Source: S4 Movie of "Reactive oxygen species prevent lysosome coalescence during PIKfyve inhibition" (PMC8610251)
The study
The authors treat cultured cells with chemicals used to raise reactive oxygen species (ROS), with or without an inhibitor of the lipid kinase PIKfyve, and examine lysosome size, number, movement and fusion, and the cytoskeleton.

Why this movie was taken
It is one of a set comparing lysosome movement in cells given vehicle, different ROS agents or the microtubule drug nocodazole. These are mouse RAW 264.7 macrophages treated with 10 µM CDNB, a thiol inhibitor used as a ROS agent, for 30 min; the caption lists no PIKfyve inhibitor. Lysosomes (here including late endosomes and endolysosomes) were pre-loaded with the fluid-phase dye Lucifer yellow, shown in white to grey. Live spinning disc confocal, single mid-cell plane, one frame about every 4 s for 3 min; the printed clock runs from 0 to about 3 min 2 s. Single panel; scale bar 7 µm. Thin lines are overlaid on the image; the caption does not explain them, but the authors tracked lysosomes with Imaris software, so they are probably computed tracks.

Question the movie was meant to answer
How do lysosomes move, in speed, path length and net displacement, in macrophages treated with CDNB?

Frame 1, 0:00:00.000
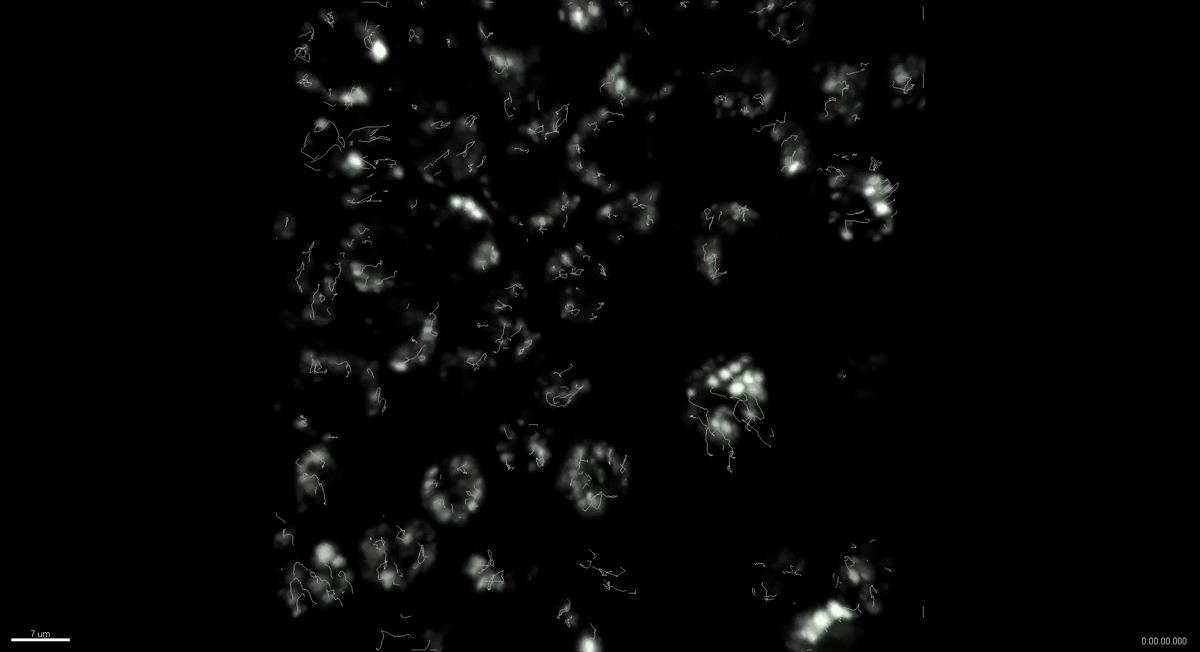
These RAW macrophages drink in surrounding fluid and pass it through endosomes to lysosomes, so the pre-loaded Lucifer yellow fills the lumen of the degradative compartments and leaves cytosol and nucleus dark. Lysosomes normally shuttle along microtubules, with dynein pulling them toward the cell centre and kinesins carrying them outward, between pauses and short undirected jiggling. These encounters allow fusion, which fission balances; PIKfyve's lipid product is known to support fission. CDNB reacts with thiols, depleting glutathione and inhibiting thioredoxin reductase [PMC10419047], so after 30 min redox stress could be affecting motors, microtubules or actin. The movie tests whether transport has changed.

At this starting point, the lysosomes are still mostly separate, dye-retaining puncta, roughly a micron across, with no grossly swollen vacuoles. In several cells they ring a dark centre, probably the nucleus; in others they crowd to one side, perhaps near the microtubule-organizing centre. Brightness differs widely between cells, probably reflecting uneven uptake and how the focal plane cuts each one.

The lines, if they are full-length tracks, already preview the motion: most are short and tangled, suggesting confined movement. Longer paths in the brightest cell that lies wholly in view (called the brightest cell below; a cell cut by the border is brighter) run in a similar direction, so lysosome transport and movement of the whole cell must be distinguished there.

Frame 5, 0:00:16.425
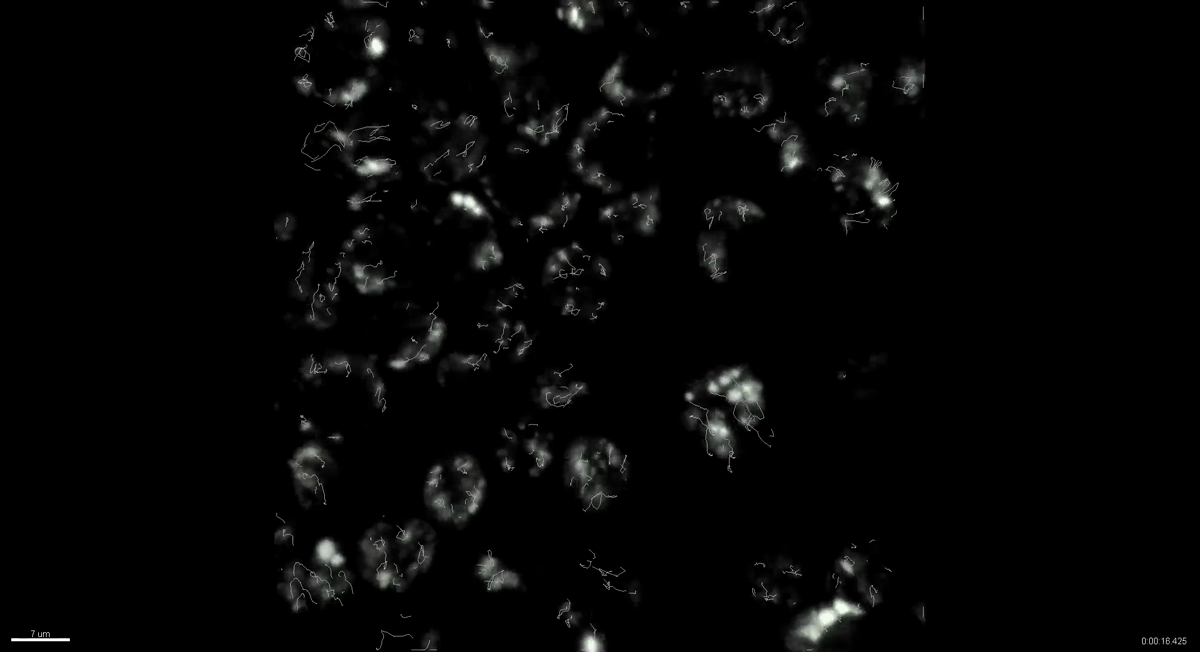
Over these 16 seconds most lysosomes stay confined, jiggling within about a micron while each cell keeps its own arrangement, whether a ring around the probable nucleus or a one-sided cluster. Short pauses and tethering on microtubules or crowding by neighbours could both produce this.

The brightest cell shows the alternative raised earlier: its upper and lower lysosome groups shift together by somewhat under a micron, keeping their pattern, which looks more like the cell body moving or changing shape than motors hauling individual organelles. The largest displacements are at the crowded side of the population, apparently within one macrophage. A bright lysosome or cluster there travels about 2.4 µm (0.15 µm/s) and ends elongated, while a smaller one about 6 µm away runs roughly 3 µm along part of a looping track, in nearly the same direction. Two bodies moving in parallel could be carried by the same shift of cytoplasm or cell body, although separate motor runs remain possible; fusion cannot be concluded. In another cell, peripheral lysosomes dim and vanish, probably by leaving the single plane.

The lines have not grown, supporting full-length tracks. Lysosomes therefore still move under CDNB, but slowing cannot be judged without the vehicle movie.

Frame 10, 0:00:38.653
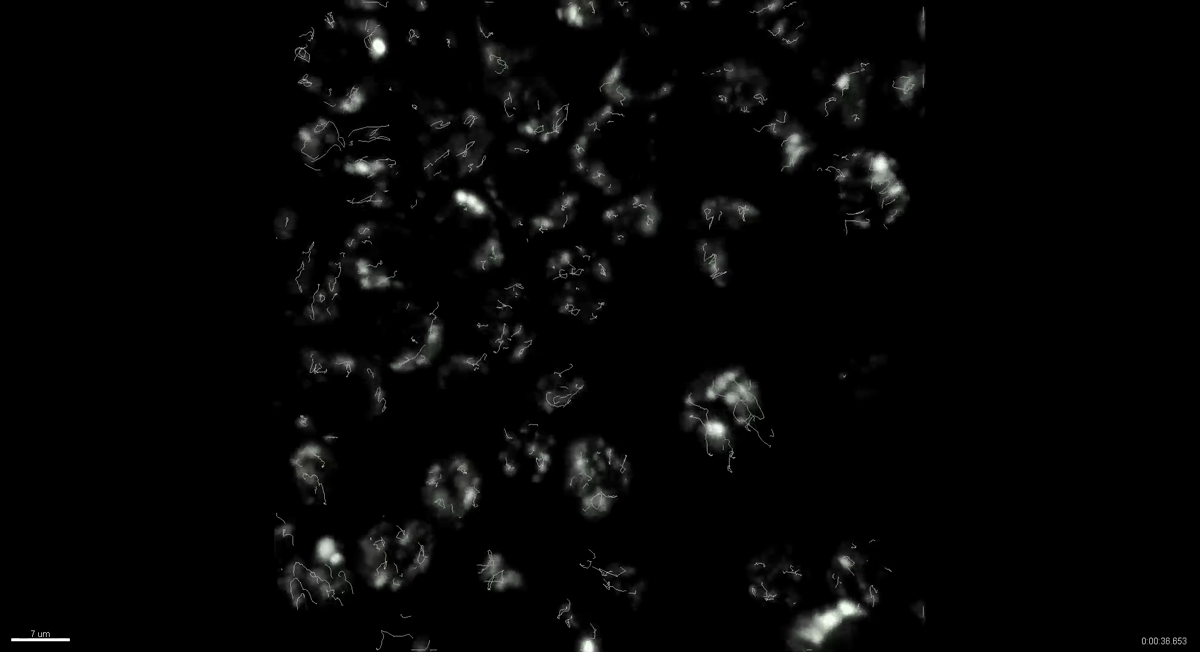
Most lysosomes remain confined, but the macrophage with the looping track now reverses the movement seen in the first 16 s. Its smaller body first gathers brightness where it had arrived, then runs roughly 3 µm in about 8 s (near 0.4 µm/s) back across the area enclosed by the looping track, which was previously almost empty of signal. The larger body several microns away also turns and shifts back by about 1.5 µm. By the end the running body has dimmed and a fainter ring of lysosomes fills the enclosed area. A microtubule motor run could explain the speed, but a turn shared by separate bodies, followed by broad filling, fits better with cytoplasm or the cell edge shifting and carrying them, perhaps partly through the focal plane.

In a second cell, near the opposite margin, lysosomes progressively spread into an arc along one side, and this collective shift also looks like cell shape change.

In the brightest cell, the upper group hardly advances while the lower one compacts into one intense body. That weakens my earlier reading of uniform translation: the cell may be contracting locally, or lysosomes clustering. Fusion remains unproven, because touching lysosomes would look the same.

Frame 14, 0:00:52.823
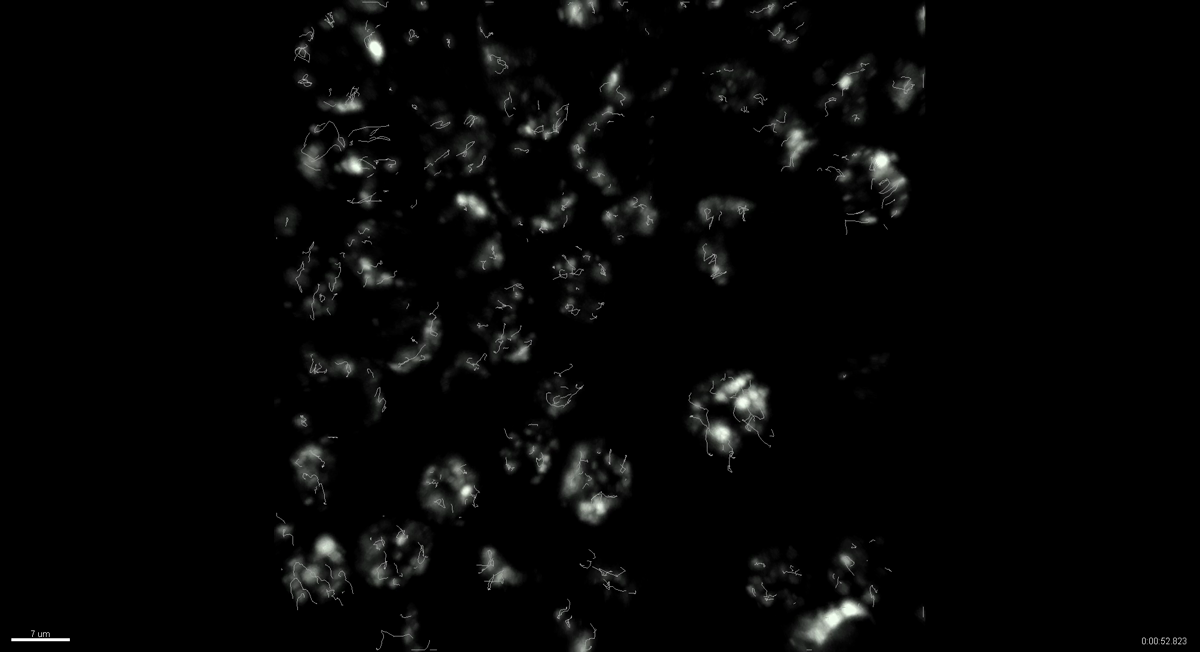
Most lysosomes stay confined over these 14 to 16 s, and the clearest displacement is again shared by neighbours. In the brightest cell, members of the upper group all advance about 1.2 to 1.5 µm (near 0.09 µm/s), while the lower group follows by only about 0.7 µm in a roughly similar direction. Whole-cell movement therefore regains support, but the unequal shift means the cell also deforms or turns. Its upper group brightens and its bodies become easier to separate, probably as it comes into focus; fission cannot be inferred.

In the crowded cell with the looping track, the faint ring does not persist: its signal slides along the far edge of the loop and gathers into a hazy patch about 3 µm away, leaving part of the track empty. That favours cell shape or focal change over stable lysosome redistribution. In two ring-shaped cells nearer the centre of the population, part of the edge brightens into compact spots with under a micron of net travel, which could be clustering, fusion or refocusing. Overall, motility persists under CDNB, but total path can greatly exceed net displacement, and part of the latter belongs to the cell.

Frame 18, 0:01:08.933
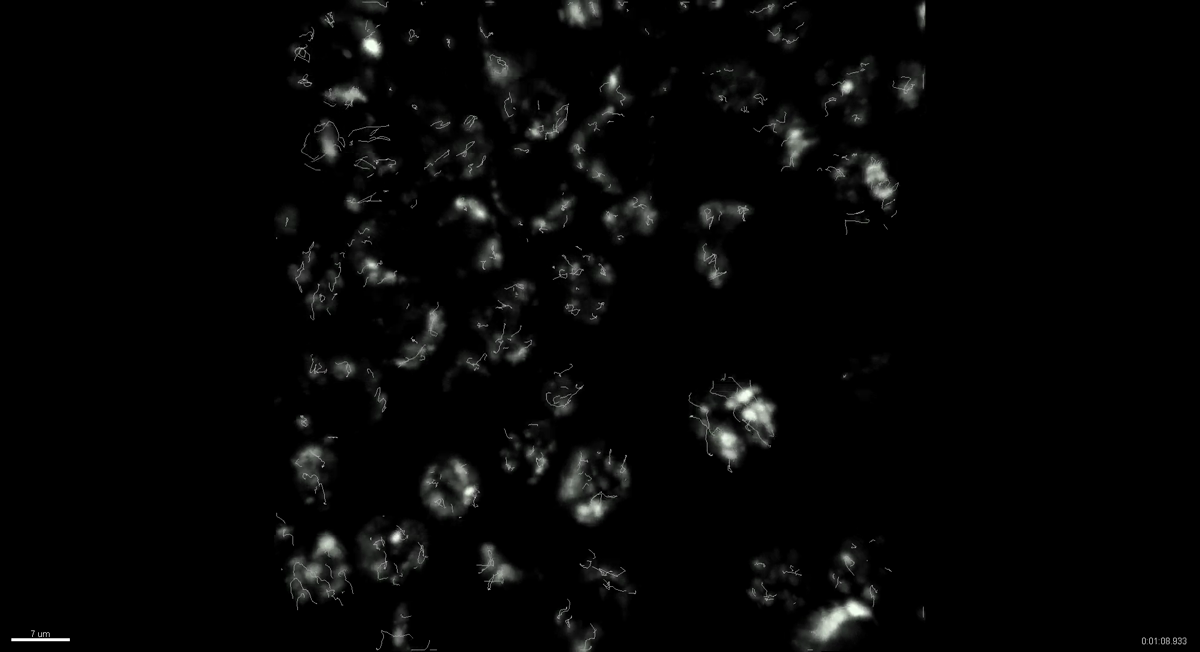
The brightest cell again moves its lysosome groups the same way, steadily but not equally: the upper group advances about 1.5 to 1.7 µm (roughly 0.1 µm/s) and the lower one only about 0.8 µm, following the shared direction of its longer tracks. Cell displacement combined with turning or deformation, probably actin-driven, explains this better than many motors running in step.

In the crowded cell with the looping track, the hazy patch becomes compact and moves about 3 µm from beyond the loop's far edge back across it. The large bright body several microns away fades early to a weak haze while shifting the same way. Loss from the plane could explain the fading, and the shared direction suggests that cytoplasm is being rearranged rather than one cluster being hauled. In a cell near the opposite margin, the brightest lysosome loses its separate outline within a short band and a peripheral one fades, so merged light cannot be read as fusion.

Most other cells keep their lysosomes confined, reinforcing that motility under CDNB is uneven between cells.

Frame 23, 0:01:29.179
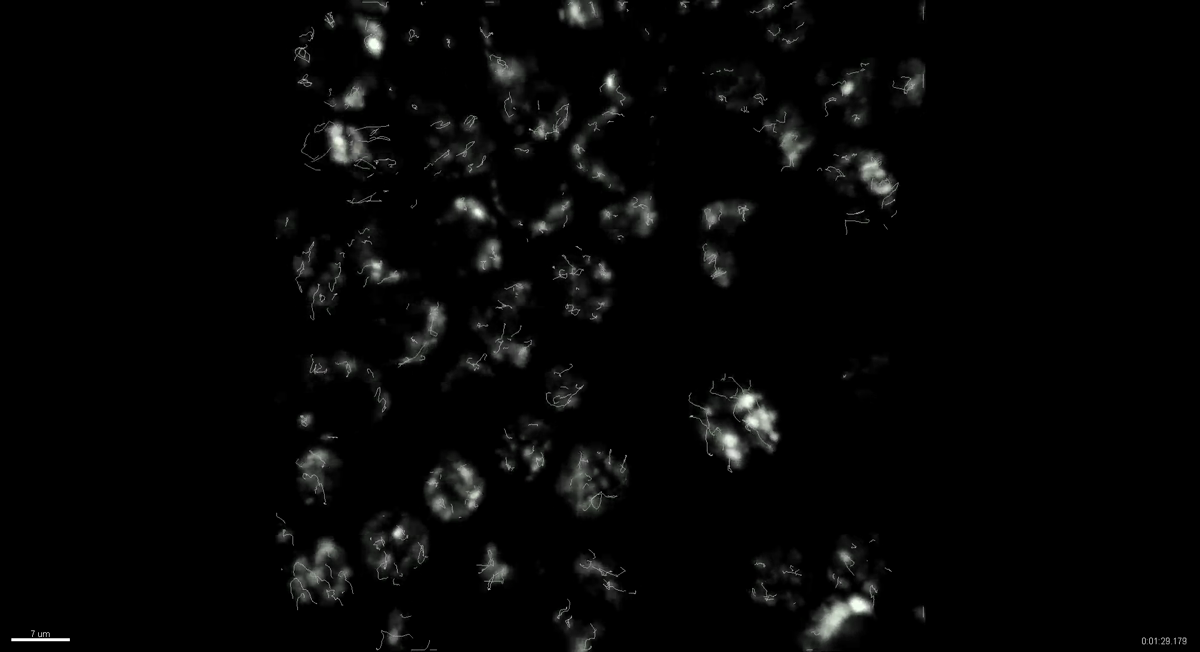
The macrophage with the looping track again rearranges its lysosomes most. Its patch advances only about 1.5 µm over 20 s (near 0.08 µm/s), but a smaller body merges into its outline, it brightens progressively and it resolves into several bodies with a fainter group beside them. Since pre-loaded lysosomes have little new dye to gain, the brightening probably means that more of them are gathering or entering the plane. The whole group has come back to about where a compact cluster stood at 0:24, having gone out across the loop and returned along its other side. Cytoplasm or the cell edge carrying many lysosomes together fits such a circuit; motor-driven clustering remains possible.

In one ring-shaped cell, a compact bright spot at the edge loses more than half its intensity while the surrounding lysosomes stay in place, and a second cell's spot dims slightly. That reversibility favours refocusing or loosening of a cluster over stable fusion, although fission cannot be excluded.

The brightest cell's lysosome groups keep drifting together, but only by about 0.4 to 1.2 µm, so its displacement has slowed. Elsewhere lysosomes remain confined and distinct, with no obvious general swelling, and motility under CDNB has neither stopped nor become uniform.

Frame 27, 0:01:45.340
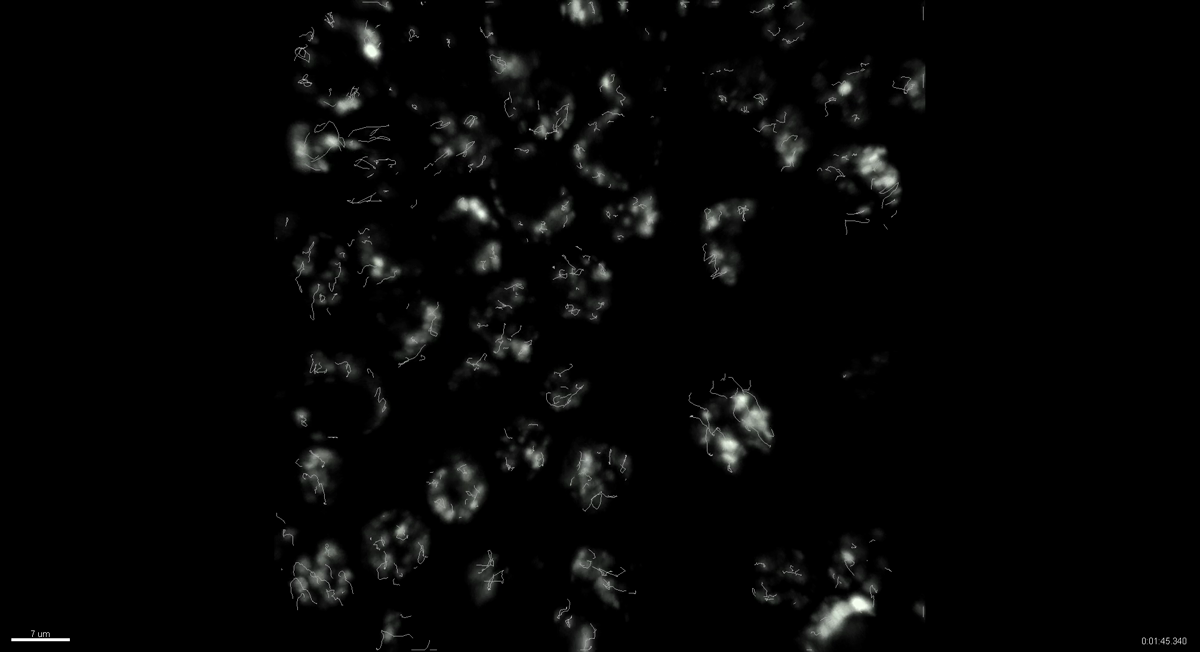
The macrophage with the looping track now sends its gathered lysosomes across the cell in two successive groups. The leading group travels about 3.5 to 4 µm, mostly within the first 8 s (near 0.45 µm/s), then slows and fans into a hazy arc. A second group barely moves for the first 4 s, then follows by roughly 3 µm in 12 s (near 0.25 µm/s), trailing a fainter body. This staggered movement along a shared path, with the leading group spreading as it arrives, suggests cytoplasm flowing through a narrowed region into a lobe or bleb, probably driven by actomyosin contraction. Motor runs along a shared microtubule bundle could reach this speed, but would not readily explain the broad arc. The earlier gathering was therefore transient, and its separation need not involve fission. It is also the second time lysosomes have swept across this area, about 64 s after the first.

The brightest cell has nearly stopped its shared drift: the lower group advances about 0.5 µm while the upper group slides sideways by up to about 0.8 µm. Most other cells keep their lysosomes confined. The fastest displacement under CDNB thus comes from one unusual cell and may overstate organelle transport.

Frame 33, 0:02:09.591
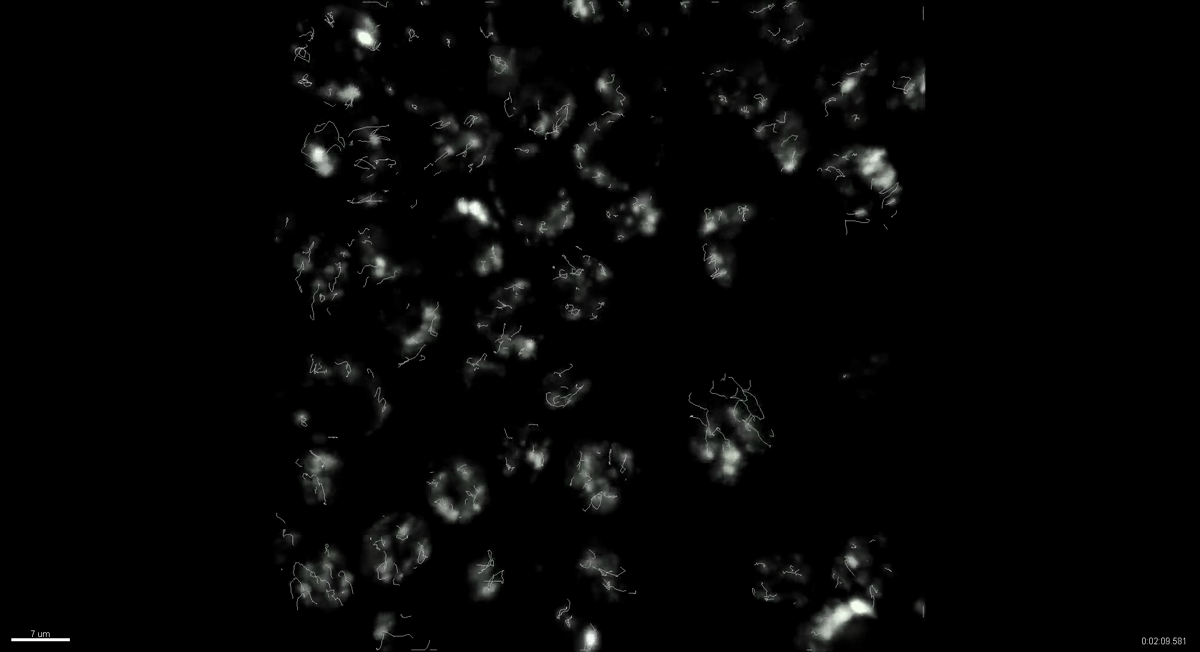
The macrophage with the looping track now reverses its rearrangement, and its two groups part. The second lysosome group never joins the first: after stalling at the mouth of the lobe it turns within about 8 s, loses brightness and slips back toward the cell interior, while the faint body that trailed it retreats ahead of it by about 3 µm (near 0.18 µm/s). The leading group's arc meanwhile collapses into one intense body with a dimmer companion, which moves about 2 to 2.5 µm (near 0.12 µm/s) along the lobe's far edge and begins to turn inward. Filling followed by emptying within tens of seconds suits a lobe or bleb that expands and is pulled back by actomyosin, although no membrane or actin marker confirms this. The intense body is probably packed lysosomes; fusion cannot be claimed.

The brightest cell speeds up again. Its lower group advances about 1.4 µm and its upper group 1.6 to 1.9 µm while dimming, mostly mid-interval. Their shared direction still favours cell movement, but the unequal shift and dimming add deformation or tilting out of the plane.

Elsewhere, a body in a cell at the border roughly doubles in brightness over the interval with little travel, probably by refocusing or clustering. Most lysosomes remain confined, so large displacements under CDNB still come mainly from a few shape-changing cells.

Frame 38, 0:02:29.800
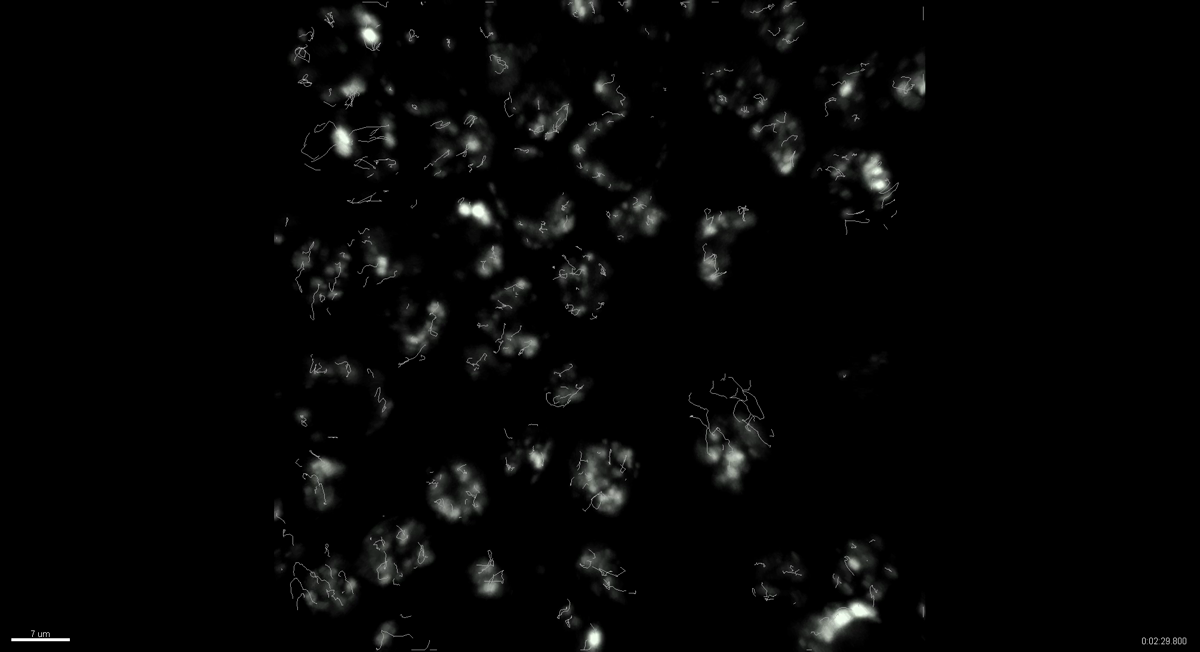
The macrophage with the looping track keeps withdrawing its lysosomes from the lobe. Their compact body travels about 3.5 µm inward, nearly all in the first 12 s (near 0.27 µm/s), then almost stops. It stays bright and becomes a single oval, leaving the outer loop dark, while the separate group that turned back earlier retreats a further 2 µm or so. Packed lysosomes riding on retracting cytoplasm that reaches its limit would explain both the travel and the stop, supporting the lobe or bleb reading; a dynein run is still possible. The body ends within about a micron of where the cluster stood at 1:29, so nearly all of its long excursion is cancelled, and both circuits have turned in the same sense, out across the loop and back along its far side.

The brightest cell's lower group drifts on by somewhat under 1 µm while its upper group fades further, so cell movement or tilting continues, more slowly. In one ring-shaped cell, lysosomal signal increasingly fills the dark centre, perhaps as lysosomes slip over the nucleus or the cell shifts in focus.

Two intense neighbouring bodies in another cell stay about 1.6 µm apart and resolvable throughout, so close apposition need not end in visible merging within 20 s, although true membrane contact is not resolved. Most other lysosomes remain confined.

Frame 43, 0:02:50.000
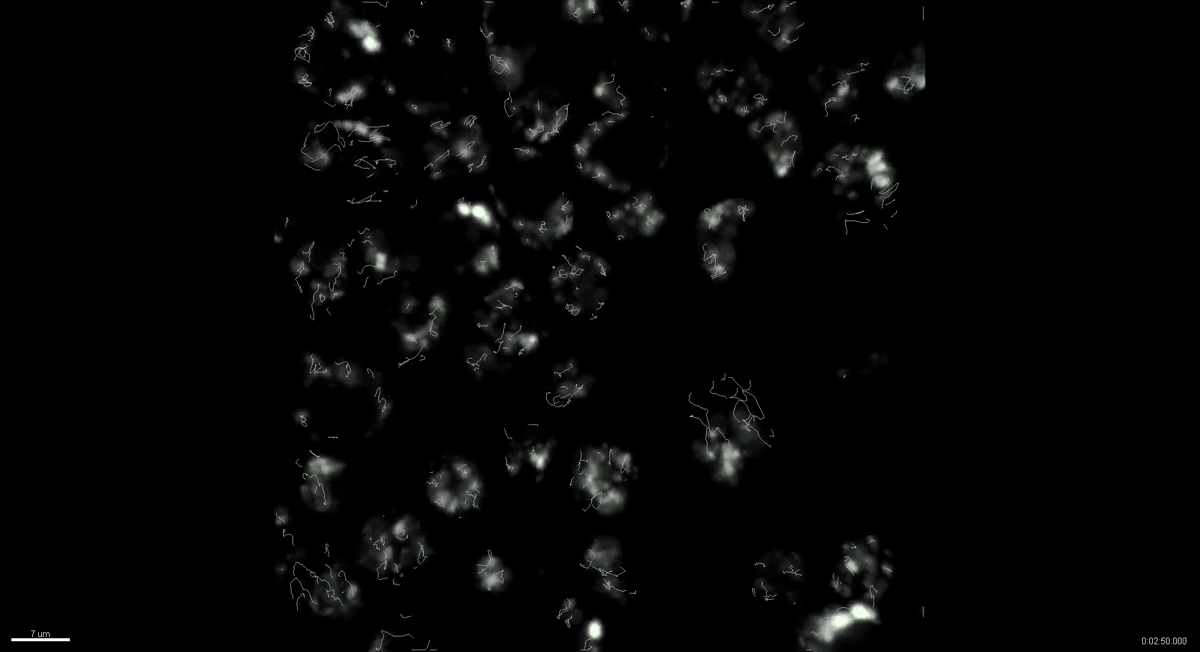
The macrophage with the looping track sends its lysosomes outward again, so last note's stop was a pause rather than the end of movement. Its packed body lingers for about 8 s while stretching toward the loop. It then moves about 2.5 µm into the loop over the next 8 s (near 0.3 µm/s), dimming into a hazy, nearly round patch. As this patch fades and slides on, the lysosomes that had retreated toward the cell interior follow it back as a narrow, brightening string, whose leading part advances about 2.5 µm. This is much like the two-stage entry about a minute ago. Repeated filling and emptying favours cytoplasm being squeezed into and out of the lobe by actomyosin contraction, and the cluster's dispersal argues against stable fusion. Motor transport and loss from the plane may contribute.

The drifting cell's lower group stalls and draws back slightly, while at the sparse side another cell's two clusters become linked into a crescent, probably through shape change or refocusing.

The two intense neighbouring bodies remain distinct after about 40 s, and most other lysosomes stay confined.

